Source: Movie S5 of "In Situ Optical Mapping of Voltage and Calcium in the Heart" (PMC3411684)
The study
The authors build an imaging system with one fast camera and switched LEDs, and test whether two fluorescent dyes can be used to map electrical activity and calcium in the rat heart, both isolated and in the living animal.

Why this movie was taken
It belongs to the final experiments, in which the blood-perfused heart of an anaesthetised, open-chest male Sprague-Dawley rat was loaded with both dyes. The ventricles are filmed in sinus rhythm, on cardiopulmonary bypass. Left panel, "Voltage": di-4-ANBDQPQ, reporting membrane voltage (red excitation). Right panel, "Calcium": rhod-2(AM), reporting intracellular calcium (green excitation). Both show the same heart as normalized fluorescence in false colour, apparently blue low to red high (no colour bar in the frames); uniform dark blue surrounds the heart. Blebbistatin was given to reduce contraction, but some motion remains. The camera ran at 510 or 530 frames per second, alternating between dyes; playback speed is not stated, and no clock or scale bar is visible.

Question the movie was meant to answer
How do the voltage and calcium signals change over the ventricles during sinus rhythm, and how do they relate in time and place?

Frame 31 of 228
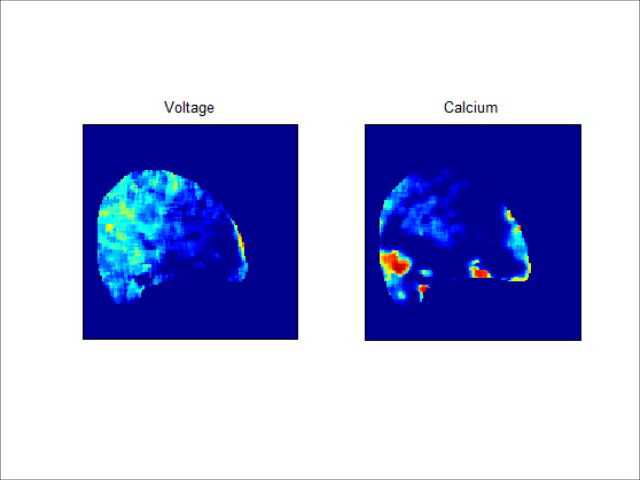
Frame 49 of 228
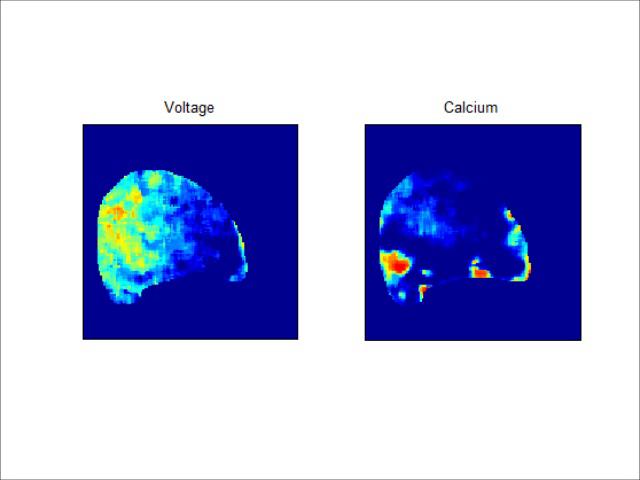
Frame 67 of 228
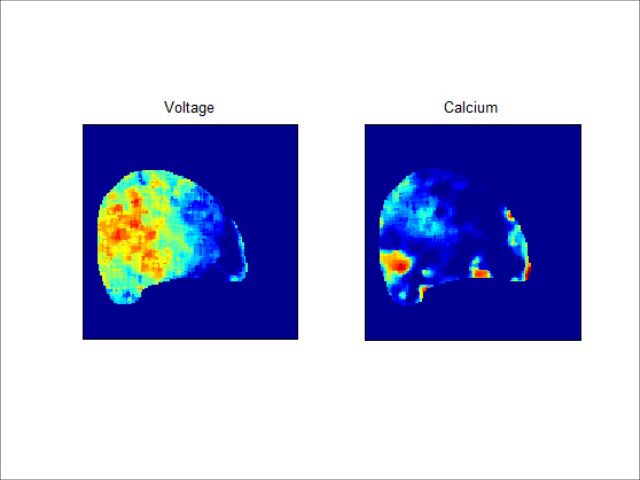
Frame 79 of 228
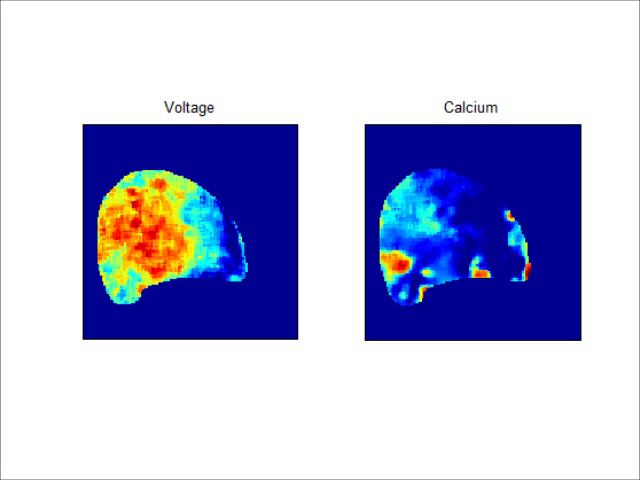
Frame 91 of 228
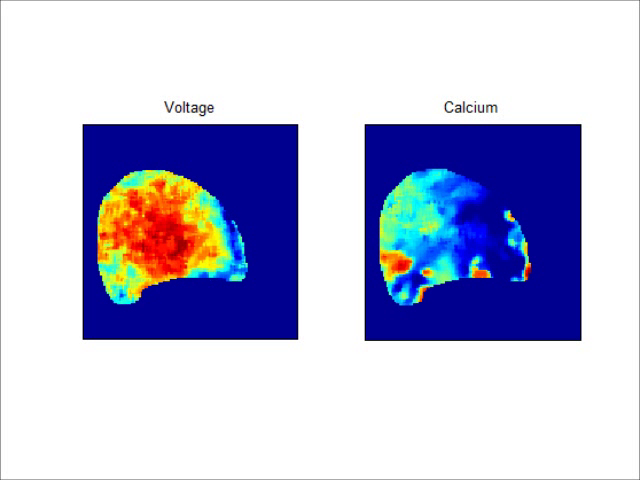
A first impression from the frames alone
Depolarisation crosses in one direction and takes about half an action potential, slow for a sinus beat. The frames show one blurred boundary moving from the early flank (49) past the centre (67) to the far flank (91-115), and the early flank is already recovering before the outer far strip peaks. By the notes' measurements, half-rise runs from about frame 52 to 93, while early muscle stays above half-level from about 52 to 139. The crossing therefore takes nearly half the local action potential, a ratio that does not depend on playback speed. Established knowledge: Purkinje-fed sinus activation normally reaches the epicardium at several sites and finishes in a small fraction of the action potential. Inference: this beat may have bundle-branch-block-like or ectopic activation, or slowed conduction from cooling on bypass, blebbistatin, dye load or ischaemia. Symmetric temporal smoothing should blur each upstroke more than it spreads half-rise times, but uneven baselines could distort the spread.

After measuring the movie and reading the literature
One-way heartbeat sweep is real, probably not slow
In the one heartbeat shown, excitation crosses the visible side of the rat heart in one direction and takes about half as long as the local electrical pulse, but the paper's own time labels put the crossing at only about 7-8 milliseconds, which does not show slowing because rat pulses are very short.

What cannot be tested comes first: this is one beat in one heart, with no ECG, no raw traces and no normal heart filmed from the same view. Normal conduction is therefore not proven. What can be tested is the claim that the beat is slow, and it is not supported.

The observation holds. After inverting the colour map, voltage half-rise moves from about frame 52 on the left flank, through 72 at the centre, to 93-98 on the right. The 5-95% spread is 7.9 distinct images against a local half-width of 13.1, a ratio of 0.5-0.6. Uneven baselines do not make the order: steepest-rise and cross-correlation timing agree, and calcium repeats it about 6-8 images later.

The problem is the yardstick. Rat action potentials are very brief, so an ordinary activation time fills much of one. Figure 5B supplies a clock: panels 4.03 ms apart match, by eye, frames of about 60, 84, 108, 132 and 156, so an image lasts about 1 ms. Calcium still rising at the movie's end fits Figure 5A at this scale, not at 2 or 4 ms. The crossing takes about 7-8 ms. Control rats need 18.8 ms for total ventricular activation (PMC4232439) and sham QRS is 17.8 ms (PMC4773605); both cover the whole ventricles, so they are bounds. By the figure's scale bar the apparent speed is about 1.6 m/s, over twice rat epicardial conduction along fibres. That argues against slow muscle or a surface ectopic focus. That the front surfaces obliquely, or at successive Purkinje-fed points, is inference.

Several measurements go the other way. Action potential width in Figure 5A is about 18-22 ms, midway between the 1 and 2 ms scales. At 2 ms the crossing would be 13-16 ms, and the apparent speed 0.8 m/s. The isolated heart is nearly synchronous, about 2.3 ms. The ratio is highest in this movie (0.60, against 0.34 in S2 and 0.07 in S1). The paper's pooled QRS is about 30 ms. A mild conduction-system delay to one flank therefore remains possible, about 13%.

One-way sweeps occur in 3 of 3 in vivo voltage movies, one infarcted, and 0 of 1 isolated hearts. Strain, sex, view, perfusion and motion differ, so the cause of that contrast is untested.

The authors already plot this propagation with an arrow and millisecond labels; the passages I read compute no conduction time. Each dye was probably sampled every 4 ms, so the sweep spans about two real samples. The finding is confirmed but ordinary.

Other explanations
Conduction-system delay to one flank (bundle-branch-like or lost breakthroughs): about 13%. For: no breakthrough ahead of the wave at sampled points; S1 far more synchronous; pooled QRS about 30 ms; aged rats can lose breakthroughs. Against: 7-8 ms is short; same sweep in 2 of 2 other in vivo hearts. Untested without ECG.
Slowed myocardial conduction (cooling, blebbistatin, dye, ischaemia): about 4%. For: dual-dye heart on bypass. Against: apparent speed 1.6 m/s; rats kept at 37 C; S1 also had blebbistatin and was synchronous. Epicardial temperature untested.
Surface ectopic focus: about 3%. For: one early side. Against: at 0.6-0.7 m/s, 14-16 mm needs over 20 ms; the paper says sinus rhythm and Fig. 5A beats are regular at about 290 ms.
Motion or display making the sweep: about 5%. For: authors acknowledge motion; baselines uneven (0.36 early flank, 0.02 far flank); about 2 true samples per crossing. Against: steepest-rise and cross-correlation order agree, calcium repeats the order, the far flank repolarises later. Smoothing, probably interpolation, limits precision.

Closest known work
Nearest: PMC3411684 (source; opened): same heart, arrow and times; does not compute conduction time. Left as new: only the half-rise measurement and the crossing/AP ratio.
PMC4232439 (opened): in vivo rat epicardial mapping in sinus rhythm; total ventricular activation 18.8 ms control, 25.0 ms aged; aged rats show multiple, single or no breakthroughs. Differs: electrodes, no dye or bypass.
PMC4773605 (opened): rat paced epicardial velocities, sham QRS 17.8 ms. Differs: velocities from paced Langendorff hearts.
PMC3984226 (opened): rat optical mapping; velocity paced, sinus rhythm for AV delay and ECG.
PMC10419066 (opened): in vivo rat epicardial arrays under drug treatment; no comparable sweep time found.
PMC12522080 (opened): no matching passage.
PMC7244500 (in situ pig optical mapping) and PMC3167353 (single-sensor mapping): listed, not opened.

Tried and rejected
A baseline or normalisation origin for the order: rejected by steepest-rise and cross-correlation timing. One image = one native frame (4.03 ms per dye): rejected, because Fig. 5B panels advance about 4 images per 4.03 ms and calcium would peak far too late. 2 ms per image: disfavoured by calcium but not excluded by the Fig. 5A voltage width (18-22 ms, between 13 and 26 ms). Proving interpolation from spectra or noise autocorrelation: inconclusive (S5 0.49, S2 0.45, S1 0.54, S3 0.17). Earlier breakthrough on the far flank: none at 8 of 9 points; the ninth is a rim with a raised, falling baseline.

